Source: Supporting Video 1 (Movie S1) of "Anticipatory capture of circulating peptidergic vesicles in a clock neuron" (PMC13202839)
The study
The authors image neuropeptide-containing dense-core vesicles in the axons of sLNv clock neurons, in living brains dissected from adult male Drosophila, to find out how the neuropeptide content of the nerve terminals is changed over the day.

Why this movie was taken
It is part of the basic description of vesicles in the distal dorsal part of sLNv axons, apparently in control flies in the morning (about 3 h after lights-on; the caption does not give the time of day). PDF-GAL4 drives Dilp2-GFP, a GFP-tagged neuropeptide that is packaged in dense-core vesicles, so bright spots report labelled vesicle content. Single greyscale panel, spinning-disk confocal, 60x water objective, strongly enlarged so that single pixels are visible. 110 images at 3 Hz (about 0.33 s apart, about 37 s in all). The anterograde direction (toward the terminals) is down, and retrograde (toward the cell body) is up. Scale bar 0.2 µm.

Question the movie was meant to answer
Do labelled vesicles move along these axons in the living brain, and if so, how and in which direction?

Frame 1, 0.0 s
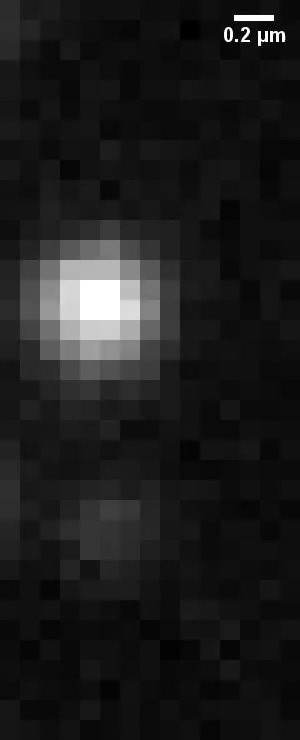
The sLNv clock neurons make neuropeptide in their cell bodies, pack it into dense-core vesicles and ship these along thin axons to release sites in the dorsal brain. The terminals cannot synthesize the peptide themselves, so their content depends on delivery, local capture, release and return traffic. In other Drosophila neurons, kinesin-family motors carry such vesicles outward along microtubules and dynein carries them back, and vesicles can pause, reverse or be held in place. This recording asks which of these behaviours occurs in a distal sLNv axon within a living brain.

Here the axon holds one strong accumulation of Dilp2-GFP and, roughly 1.1 µm closer to the terminals, a much weaker one. The strong signal is compact, about 0.4–0.5 µm across, but optical blur enlarges anything as small as a dense-core vesicle, so it could be one well-loaded vesicle or a few packed together. The weak one may carry less tagged peptide or lie out of focus. Little signal lies between them, as expected if the peptide is packaged in vesicles rather than spread along the axon. The axon's own outline is unlabelled, and a single frame cannot show whether either vesicle is attached to a working motor or is stationary.

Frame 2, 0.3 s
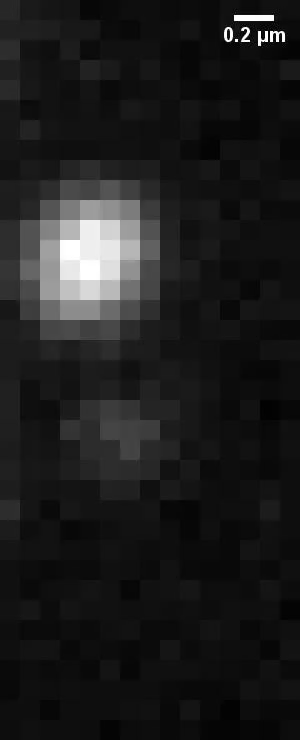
Both labelled vesicle signals have shifted toward the cell body. The strong accumulation moved roughly 0.25 µm and the weak one about 0.45 µm in a third of a second, if the faint spot is the same vesicle in both frames. That corresponds to about 0.7 and 1.4 µm/s, within the range known for fast microtubule transport in other neurons, and the retrograde direction makes dynein the likely motor.

The gap between them narrowed from about 1.1 to 0.9 µm. A rigid shift of the brain would have kept that spacing, so drift alone cannot explain both displacements, although it could account for the part they share. The difference suggests that the vesicles are driven separately, each by its own motors, rather than being linked cargo. One step cannot yet separate a sustained run from a brief excursion, and the strong vesicle's movement is the less certain of the two.

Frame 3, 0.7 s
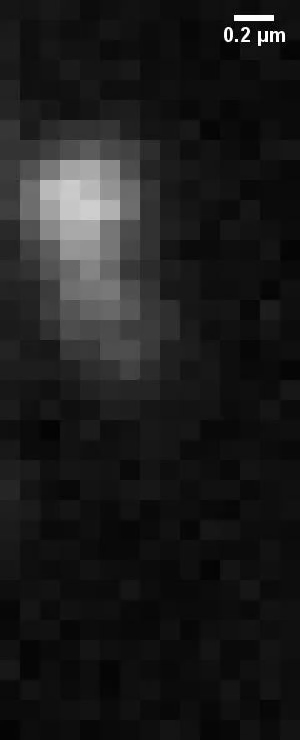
Both labelled signals continue toward the cell body, so the retrograde movement is now more than a single excursion. The strong accumulation advanced about another 0.3 µm (roughly 0.9 µm/s). If the faint vesicle now forms the terminal-side end of the elongated signal, it moved 0.4–0.6 µm and is still closing the gap. Continued unequal movement supports motor-driven transport, probably by dynein, over drift of the whole brain.

Dilp2-GFP now trails from the strong signal as a tail that is brighter than the faint vesicle was, while the main peak has dimmed. Overlap with the catching-up vesicle probably explains part of this. The accumulation may also contain several vesicles, with one lagging as the others advance, although movement during the exposure or a focus change could also spread and weaken the signal. Dimming alone is therefore no evidence of peptide release, and proximity does not show that the vesicles have joined.

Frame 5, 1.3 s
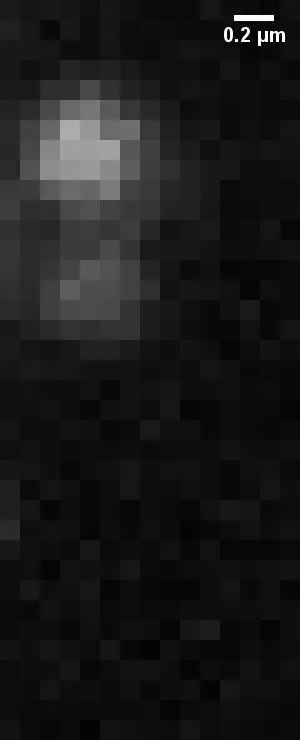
The two vesicle signals have separated again, so their closeness was not stable joining. The leading, strong accumulation keeps moving toward the cell body but more slowly, covering about 0.25 µm in two-thirds of a second (roughly 0.4 µm/s). The trailing signal first closes up, its terminal-side edge advancing about 0.2 µm, then stops while the leader moves on. The spacing between their centres grows from about 0.5 to 0.7 µm, and the bridge between them darkens.

One advancing while the other stalls rules out drift of the brain as the sole cause and fits cargoes with independently engaged motors. The trailing vesicle may have lost dynein engagement, met an obstacle, or entered a tug-of-war with kinesin; the signal cannot distinguish these. It is still broad, so it may combine the original faint vesicle with one left behind by the strong accumulation.

Both signals have dimmed, more simply explained by focus change or bleaching than by peptide release.

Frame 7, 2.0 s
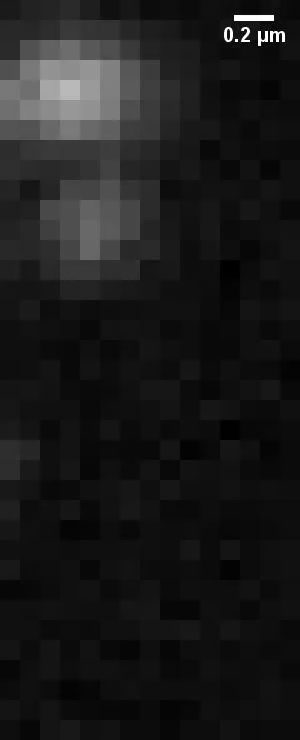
The pause in the trailing vesicle signal was brief. It resumes retrograde movement, advancing about 0.2 µm in a third of a second, then nearly stalls while the strong leader makes its larger step, also just under 0.2 µm. Both end about 0.3 µm closer to the cell body (roughly 0.45 µm/s), still 0.7 µm apart. Alternating runs and pauses fit intermittent dynein engagement, but the differences are only one or two pixels.

A very faint signal at the edge of the view stayed within about a pixel while the other two ran over the first 1.3 s, and now also shifts about 0.3 µm toward the cell body. It is probably another vesicle beginning a retrograde run, perhaps in a neighbouring axon. Its earlier stillness argues against steady brain drift as the source of the first runs, although some shared movement in this interval cannot be excluded.

The leader now broadens sideways, probably because it overlaps another vesicle in a neighbouring axon or the same one. Neither signal dims further, consistent with the peptide remaining inside travelling vesicles.

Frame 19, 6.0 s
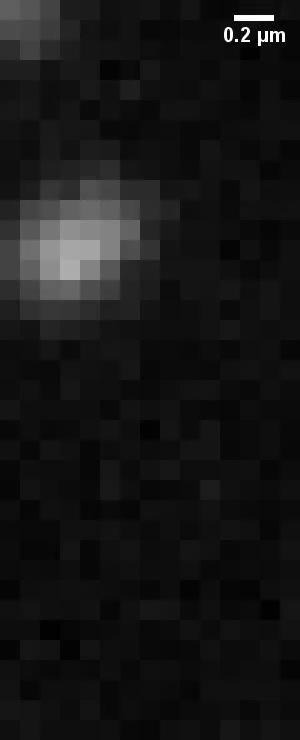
The axon now shows neighbouring vesicles in different transport states. The strong leader leaves toward the cell body by about 3.3 s, and its sideways broadening resolves at 2.7 s into a dimmer companion that follows it out. The trailing vesicle stays within roughly one pixel until at least 4.7 s, stalled probably through lost motor engagement or tethering.

The faint edge signal proves to be another retrograde vesicle. It draws level with the stalled one at about 4.0 s, passes it and leaves the view at 6.0 s, about 2.2 µm in 4 s (0.55 µm/s). The stall therefore does not block all traffic, although the passing vesicle may be on another microtubule or in a neighbouring axon.

From 4.3 s Dilp2-GFP also enters from the cell-body side and advances steadily, about 1 µm by 6.0 s (roughly 0.7 µm/s), crossing the retrograde vesicle near 5 s. This fits an anterograde vesicle, probably kinesin-driven, although the two overlap as they cross. By 6.0 s it lies beside the stalled vesicle, so that spot looks brighter and shifted about 0.1–0.2 µm. The overlap does not show fusion.

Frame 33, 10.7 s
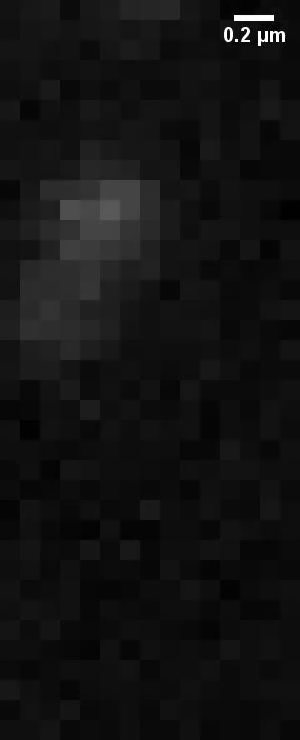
The axon now shows clear two-way traffic: a brightly loaded signal leaves the stalled vesicle and runs toward the terminals, then proves to be at least two vesicles. It covers about 1.1 µm by 6.7 s, at up to about 1.8 µm/s. At 7.3 s it resolves into two spots, whose Dilp2-GFP together matches the single signal just before. One runs ahead about 0.6 µm in a third of a second and is gone by about 7.7 s; the other hesitates, resumes at 0.8–1.0 µm/s and exits at about 8.3 s. Cargoes that travelled together thus separated, as expected if each has its own motors. Kinesin is likely; in other fly neurons, kinesin-3 (Unc-104) drives fast anterograde dense-core vesicle movement (PMC12772503).

The stalled vesicle stays within about a pixel throughout and returns to a lower brightness after the departure. The brightening at 6.0 s was therefore mostly overlap, without fusion. Movement past a stationary neighbour also excludes tissue drift.

At 10.7 s a weaker Dilp2-GFP signal lies about 0.5 µm on the terminal side of the stalled vesicle. Faint signal at the cell-body edge at 10.0 s, then just short of the stalled vesicle at 10.3 s, suggests another anterograde vesicle passing it at about 2–2.5 µm/s.

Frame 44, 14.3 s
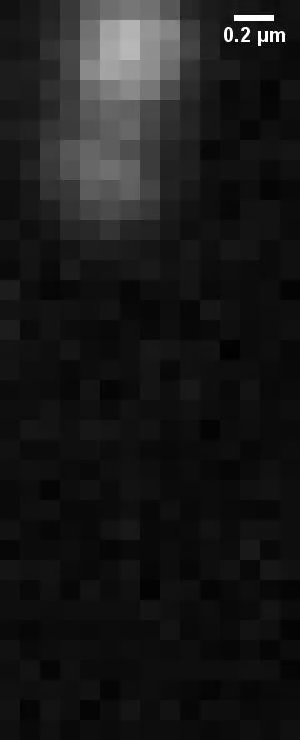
The weaker vesicle beside the stalled one at 10.7 s is another anterograde cargo, probably pulled by kinesin: it lies about 1.2 µm closer to the terminals by 11.3 s (about 1.8 µm/s) and has left by 12.0 s. A third, much fainter vesicle repeats this at 13.3–14.0 s, covering about 0.65–0.85 µm per frame (roughly 2–2.5 µm/s), the fastest movement so far, although it is seen in only three frames. Both pass the stalled site, so its hold is local to that vesicle.

Meanwhile a bright accumulation enters from the cell-body side at about 11.0 s, creeps in by a few tenths of a micrometre until 12.7 s, and then nearly holds about 0.7 µm short of the stalled vesicle. It may be the strong leader returning after a reversal, but its identity was lost outside the view. The stalled vesicle shifts about 0.2 µm toward the cell body by 11.3 s, then only jitters, suggesting a loose tether or brief motor engagement.

From 14.0 s the stalled site and the gap brighten, perhaps as another vesicle leaves the accumulation or passes. Fusion is not shown.

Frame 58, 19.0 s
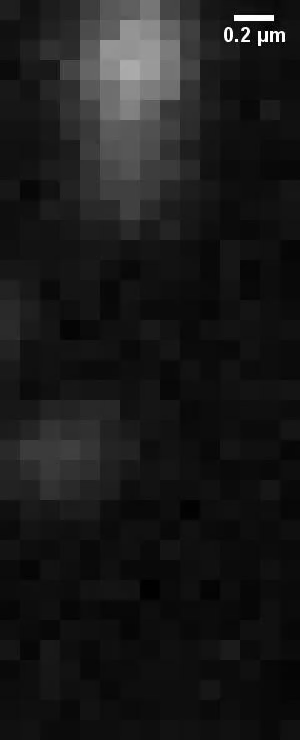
A vesicle runs from the stalled site toward the terminals, then stops in mid-axon, so an anterograde run can end in an en passant pause. It covers about 0.4 µm by 15.0 s and another 0.9 µm by 16.0 s, then creeps only about 0.1 µm and stays within roughly a pixel until 19.0 s. Kinesin probably drives the run, and detachment, tethering or opposing dynein could end it.

As it leaves, a dimmer vesicle alongside heads the other way, reaching the cell-body edge of the view at 15.6 s (about 1 µm/s). Dilp2-GFP also persists near the stalled site, as a tail on the accumulation. The 14.0–14.3 s brightening was therefore more than one vesicle, but either the long-stalled vesicle or a newcomer may have left. The accumulation advances only 0.1–0.2 µm, then nearly holds.

The newly stopped vesicle dims gradually, which bleaching or defocus could cause as well as release. Others probably pass it: a very faint signal lies just short of it at 16.6 s and beyond it at 17.3–18.0 s. A brighter anterograde vesicle enters beside the accumulation at 17.7 s and lies 0.7 µm short of the stopped one at 19.0 s (about 1 µm/s), offset sideways and so possibly in a neighbouring axon.

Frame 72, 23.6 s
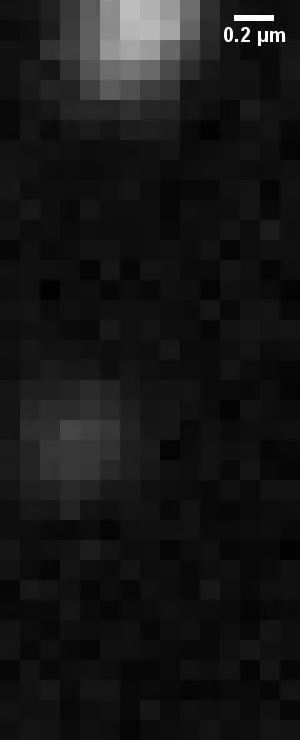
The long-stalled vesicle finally seems to leave, ending a hold of about 20 s if it is the same one. The accumulation edges about 0.2 µm toward the cell body by 20.6 s, uncovering the stalled signal as a separate spot that did not follow, so the two were neighbours rather than fused. That spot holds until about 22.3 s, shifts slightly toward the accumulation by 23.0 s, and has left its site by 23.3 s, when a weaker shoulder lies about 0.25 µm closer to the accumulation (roughly 0.8 µm/s). A short retrograde run into the accumulation, probably by dynein, is the best fit: the accumulation is fuller and slightly brighter at 23.6 s, and no signal appears between the site and the stopped vesicle. The two are then too close to resolve, and fusion is not shown.

The en passant vesicle stays within about a pixel, now for some 7 s. Its brightness fluctuates without further decline, weakening any reading of its earlier dimming as release. Faint Dilp2-GFP beside it at 19.6 s, mostly gone by 20.6 s, fits the anterograde vesicle passing.

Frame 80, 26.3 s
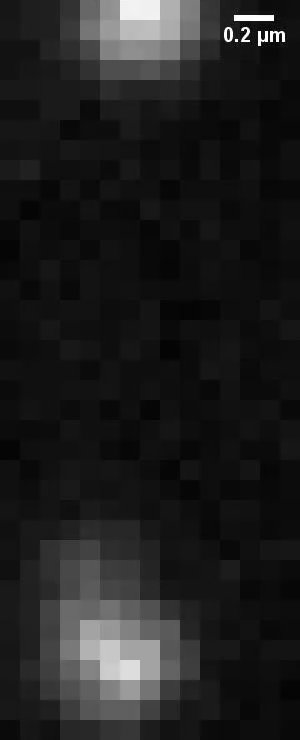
The en passant vesicle resumes travel toward the terminals after about 7 s, so its stop was a reversible pause rather than permanent capture. It moves about 0.45 µm between 23.6 and 25.3 s (roughly 0.25 µm/s), slower than the earlier runs, then nearly holds until 26.0 s. Kinesin has probably re-engaged, and the low speed could reflect short unresolved runs and pauses, opposing dynein or a dragging tether. The accumulation does not follow and edges about 0.1 µm toward the cell body by 26.3 s, which argues against whole-brain drift.

Meanwhile a strongly loaded vesicle or cluster enters from the terminal side at 25.3 s and runs toward the cell body at about 0.4 µm/s, probably carried by dynein. It could be one of the earlier anterograde vesicles returning, but identity is lost outside the view.

By 26.3 s the two signals overlap, with the weaker vesicle still visible as a tail on the cell-body side. They are meeting from opposite directions, and fusion or linkage is not shown.

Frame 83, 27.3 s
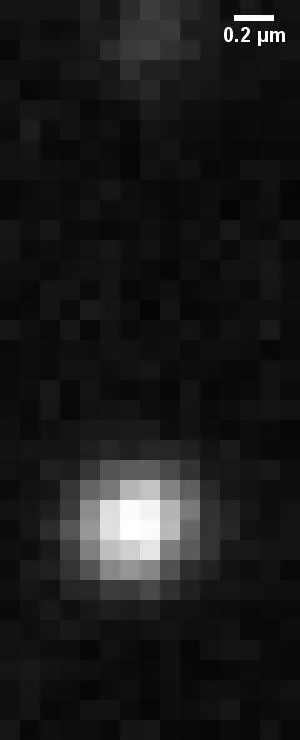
The strongly loaded vesicle or cluster meets the former en passant vesicle, hesitates, then accelerates toward the cell body. It hardly moves from 26.3 to 26.6 s, then advances about 0.25 µm and 0.4 µm in successive frames (roughly 0.7 and 1.2 µm/s). Dynein probably drives this run, and the hesitation could be a brief tug-of-war or obstruction, or just intermittent motor engagement.

The weaker vesicle probably slipped past and ran out toward the terminals. At 26.6 s the single spot is about as bright as the two were together just before, as if they were level. At 27.0 s a weak signal lies at the terminal edge of the view while the runner moves away from it, and by 27.3 s it is gone. That would need at least about 1.2 µm/s, within the range of earlier anterograde runs. The weak signal is only partly in view, so reversal and co-transport with the stronger cargo are not fully excluded. Either way the encounter neither joined them visibly nor stopped the strong cargo for long.

The long-held accumulation also leaves toward the cell body, its signal shrinking from the edge of view over 26.3–27.0 s. A faint signal there at 27.3 s could be a vesicle left behind or a new anterograde arrival.

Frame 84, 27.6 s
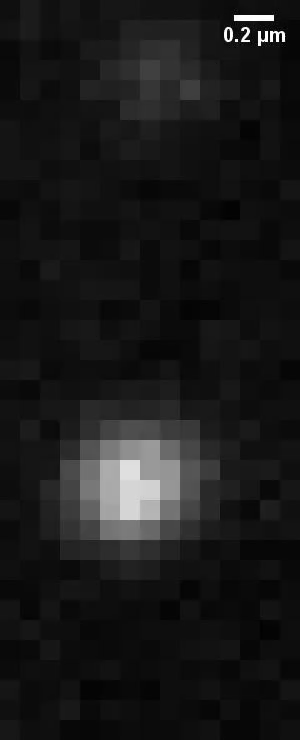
The axon again carries cargo both ways at once, as the strongly loaded vesicle or cluster keeps running toward the cell body but slows. It covers about 0.2 µm in this third of a second (roughly 0.6 µm/s), half its previous speed. Dynein probably still drives it, and the slowing could reflect brief disengagement, opposing kinesin or a pause shorter than the frame interval.

The faint vesicle at the cell-body end shifts about 0.2 µm toward the terminals, entering fully into view. That favours a new anterograde arrival, probably kinesin-driven, over a vesicle simply left behind by the departed accumulation, although one step of such a dim signal is weak evidence. The opposite movements again rule out shared drift as the explanation.

The runner also dims without any vesicle separating from it, so its brightness at 27.3 s is weak evidence for co-transport. Focus change is the simpler reading, and release is not shown.

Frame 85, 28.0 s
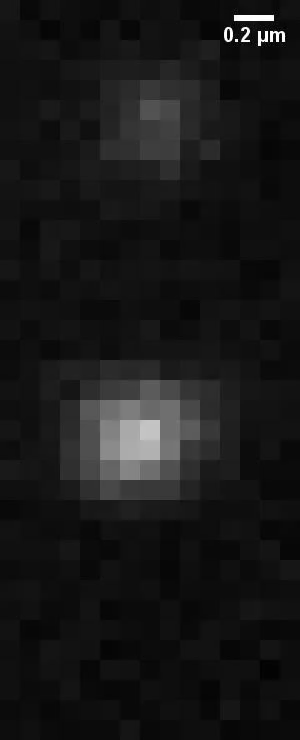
The oppositely directed vesicles keep moving toward each other, so the axon's two-way transport now persists over successive steps. The strongly loaded vesicle or cluster advances another 0.2 µm toward the cell body (about 0.6 µm/s). It therefore holds the pace to which it had slowed, rather than coming to a stop. Dynein probably remains engaged, and the lower speed could reflect a different set of active motors, drag from opposing kinesin, or pauses too short to resolve.

The faint vesicle moves a similar 0.2 µm toward the terminals. This second consistent step strengthens the case for an anterograde, probably kinesin-driven arrival over a vesicle left behind. The gap between the two shrinks from about 2.0 to 1.6 µm, with no signal bridging it.

The runner's Dilp2-GFP dims again and looks flatter, but it leaves no trail and sheds no visible vesicle. That fits drift out of focus better than peptide loss, although these frames cannot prove it.

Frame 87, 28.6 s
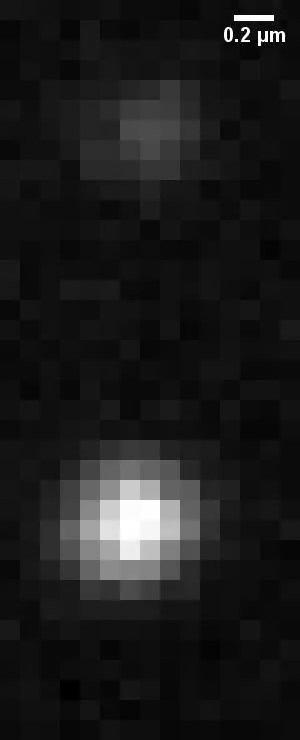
The strongly loaded vesicle or cluster reverses direction in view and heads back toward the terminals, so the same cargo travels both ways in this axon. After its retrograde run it moves about 0.15 µm toward the terminals by 28.3 s, then about 0.3 µm more by 28.6 s (roughly 0.45, then 0.9 µm/s), with no pause longer than a frame. In other neurons dense-core vesicles carry kinesin and dynein together, so kinesin has probably taken over as dynein disengaged or was switched off. The earlier slowing may have been a prelude to this, but that is a guess.

The faint vesicle stays within about a pixel, so its anterograde advance has stalled and the gap reopens to about 2.0 µm. Tissue drift therefore cannot explain the reversal.

The whole signal turns back, leaving no visible vesicle behind, and Dilp2-GFP becomes much brighter. This recovery supports defocus over peptide release for the preceding dimming, although closer overlap of clustered vesicles could contribute.

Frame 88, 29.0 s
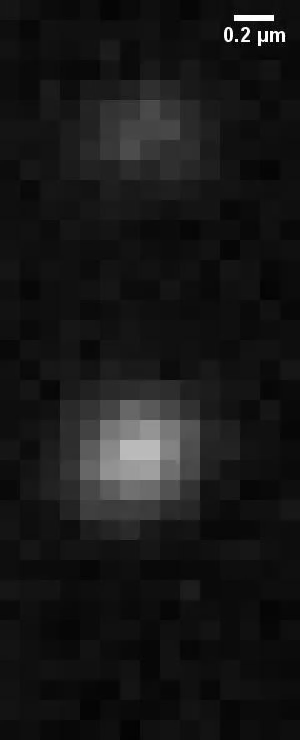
The strongly loaded vesicle or cluster turns around again and runs back toward the cell body, so its anterograde turn was a brief excursion and not a committed change of direction. It covers about 0.35 µm in this third of a second (roughly 1 µm/s), nearly undoing the preceding advance of about 0.45 µm. Dynein has probably regained control from kinesin. Such rapid switching fits both motors staying on the cargo and alternating in activity, although a vesicle recoiling on an elastic tether could look similar.

The faint vesicle remains stalled within about a pixel, and the gap falls from 2.0 to about 1.6 µm, so shared drift cannot explain the return.

The moving cargo's Dilp2-GFP dims once more and leaves no separate vesicle behind. Its signal has now weakened, recovered and weakened as it shuttled, lowest toward the cell body, perhaps because the axon tilts through the focal plane. Peptide loss would not produce that recovery.

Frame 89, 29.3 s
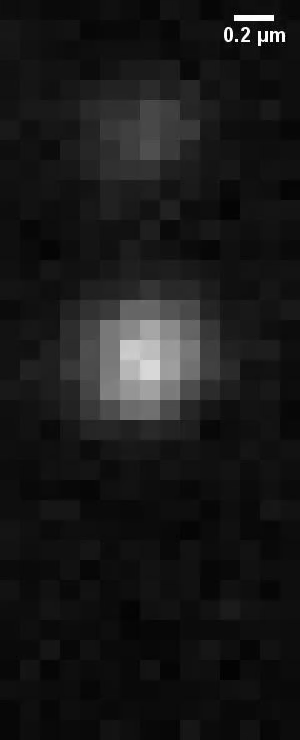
The strongly loaded vesicle or cluster commits to its second retrograde run and speeds up. It covers about 0.45 µm toward the cell body in this third of a second (roughly 1.4 µm/s, against 1 µm/s in the previous step). It now lies well past the point where it turned back at 28.0 s, so the anterograde excursion delayed its return without preventing it. Elastic recoil would more likely carry it back toward a resting position than beyond it, which favours active transport, probably by dynein with little opposition from kinesin.

The faint vesicle stays within about a pixel, still stalled, and the gap falls from about 1.6 to 1.2 µm, with no signal bridging it.

The cargo's Dilp2-GFP brightens as it advances, which contradicts my suggestion that a tilted axon makes it dimmest toward the cell body. Focus fluctuation or rearrangement of clustered vesicles is more likely, and the recovery again argues against peptide loss.

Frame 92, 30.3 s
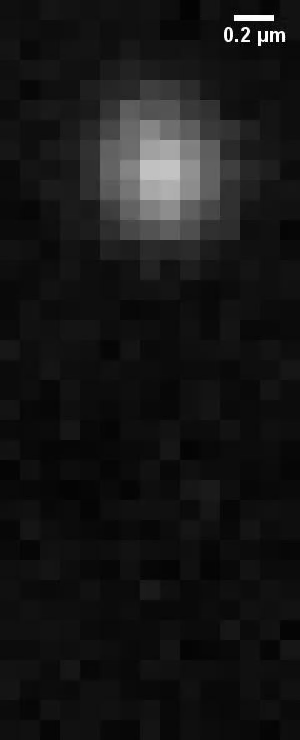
The strongly loaded vesicle or cluster completes its retrograde run but brakes sharply as it reaches the stalled faint vesicle. It covers about 0.5 µm, then 0.3 µm, then only 0.1 µm in successive frames (roughly 1.6, 0.9 and 0.3 µm/s). Dynein probably drives the fast phase. The slowing could mean that the stalled vesicle or its tether obstructs the track, that kinesin is opposing again, or that dynein is disengaging. This cargo also hesitated at its earlier encounter near 26.5 s, which makes crowding plausible, but two encounters are weak evidence.

The faint vesicle stays within about a pixel during the approach, so it neither retreats nor is pushed visibly. By 30.0 s it survives only as a shoulder on the cell-body side of the stronger signal, and by 30.3 s the two are too close to resolve. Fusion or linkage is not shown.

The axon behind the runner is empty, so no labelled vesicle was shed. Its Dilp2-GFP dims during the fastest step without a smear along the path, so defocus is likelier than blurring by movement. The slight recovery that follows coincides with overlap and may simply add the faint vesicle's light.

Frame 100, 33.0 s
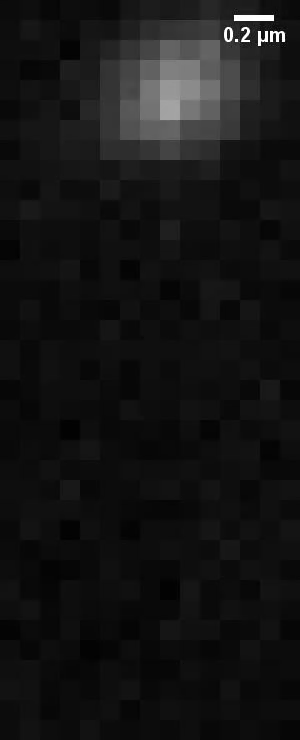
The strongly loaded vesicle or cluster settles into a near-stop at the faint vesicle's site, so its retrograde run ends in a pause rather than carrying it straight past. It holds until 30.6 s, makes one further shift of about 0.3 µm toward the cell body by 31.3 s (about 0.4 µm/s on average), then creeps only about 0.1 µm by 33.0 s. Dynein probably re-engaged briefly. Tethering, obstruction or opposing kinesin could now restrain the cargo. The earlier accumulation also held near this end of the axon, hinting at a local capture site, but that is a guess.

The faint vesicle is no longer separable. Because the stop falls close to where it had stalled, the broad, flickering Dilp2-GFP signal may contain both cargoes; fusion is not shown, and the faint one could have left unseen.

The peak dims while the cargo hardly moves, so motion blur alone does not explain its brightness changes. Defocus, bleaching or spreading of clustered vesicles would suffice, without release.

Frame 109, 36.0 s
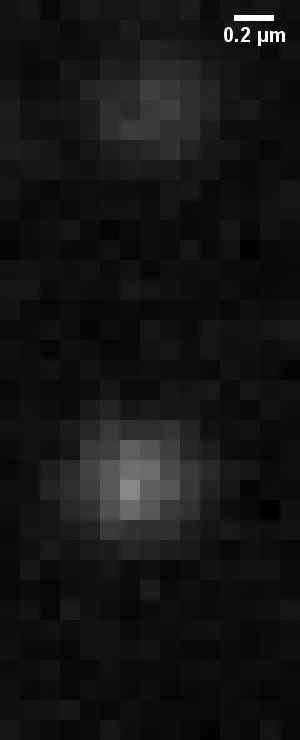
The cargoes that overlapped at the pause site come apart, so their overlap was not fusion or stable linkage. The strongly loaded vesicle or cluster resumes its retrograde run: the signal stretches by 34.0 s, its bright part reaches the cell-body edge by 34.6 s (roughly 0.4 µm/s), and it is gone by 35.0 s. Dynein has probably re-engaged after the pause of about 3 s. A weaker vesicle stays behind within about a pixel, probably the faint one that stalled here earlier. It has nearly the same brightness as that vesicle had before the encounter and lies about 0.1 µm from the same place, although shedding from a cluster would look similar. Its near-constant Dilp2-GFP gives no sign of peptide loss.

Another well-loaded vesicle enters from the terminal side at 35.0 s and runs toward the cell body. It covers about 0.85 µm between 35.3 and 36.0 s (1.3 µm/s), again fitting dynein-driven transport, and is now about 1.9 µm from the stalled vesicle. That vesicle's immobility excludes tissue drift. The newcomer may be an earlier anterograde vesicle returning, but its identity outside the view is unknown.

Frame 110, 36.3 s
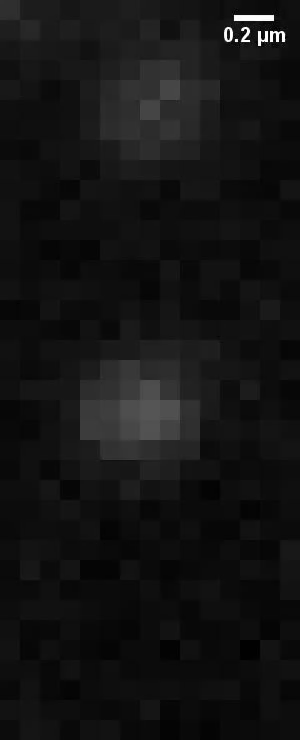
The newly arrived vesicle continues its run toward the cell body, covering about 0.35 µm in this third of a second (roughly 1.1 µm/s, against 1.3 µm/s over the preceding frames). Dynein probably still drives it. The small drop in speed is within about a pixel, so it is not evidence of braking. The weaker vesicle stays within a pixel, still stalled, and the gap narrows from about 1.9 to 1.6 µm. The axon thus still holds one moving and one stationary cargo, which local motor engagement or tethering explains better than tissue drift.

The runner's Dilp2-GFP drops by roughly a third while its spot stays compact and is not stretched along the path. Movement during exposure should stretch it along the track, so passing out of the focal plane is the likelier cause. It leaves no vesicle or trail behind, and one dimmer frame does not indicate release.

A trace of signal at the cell-body edge could be another vesicle, but it is too faint and brief to assign.

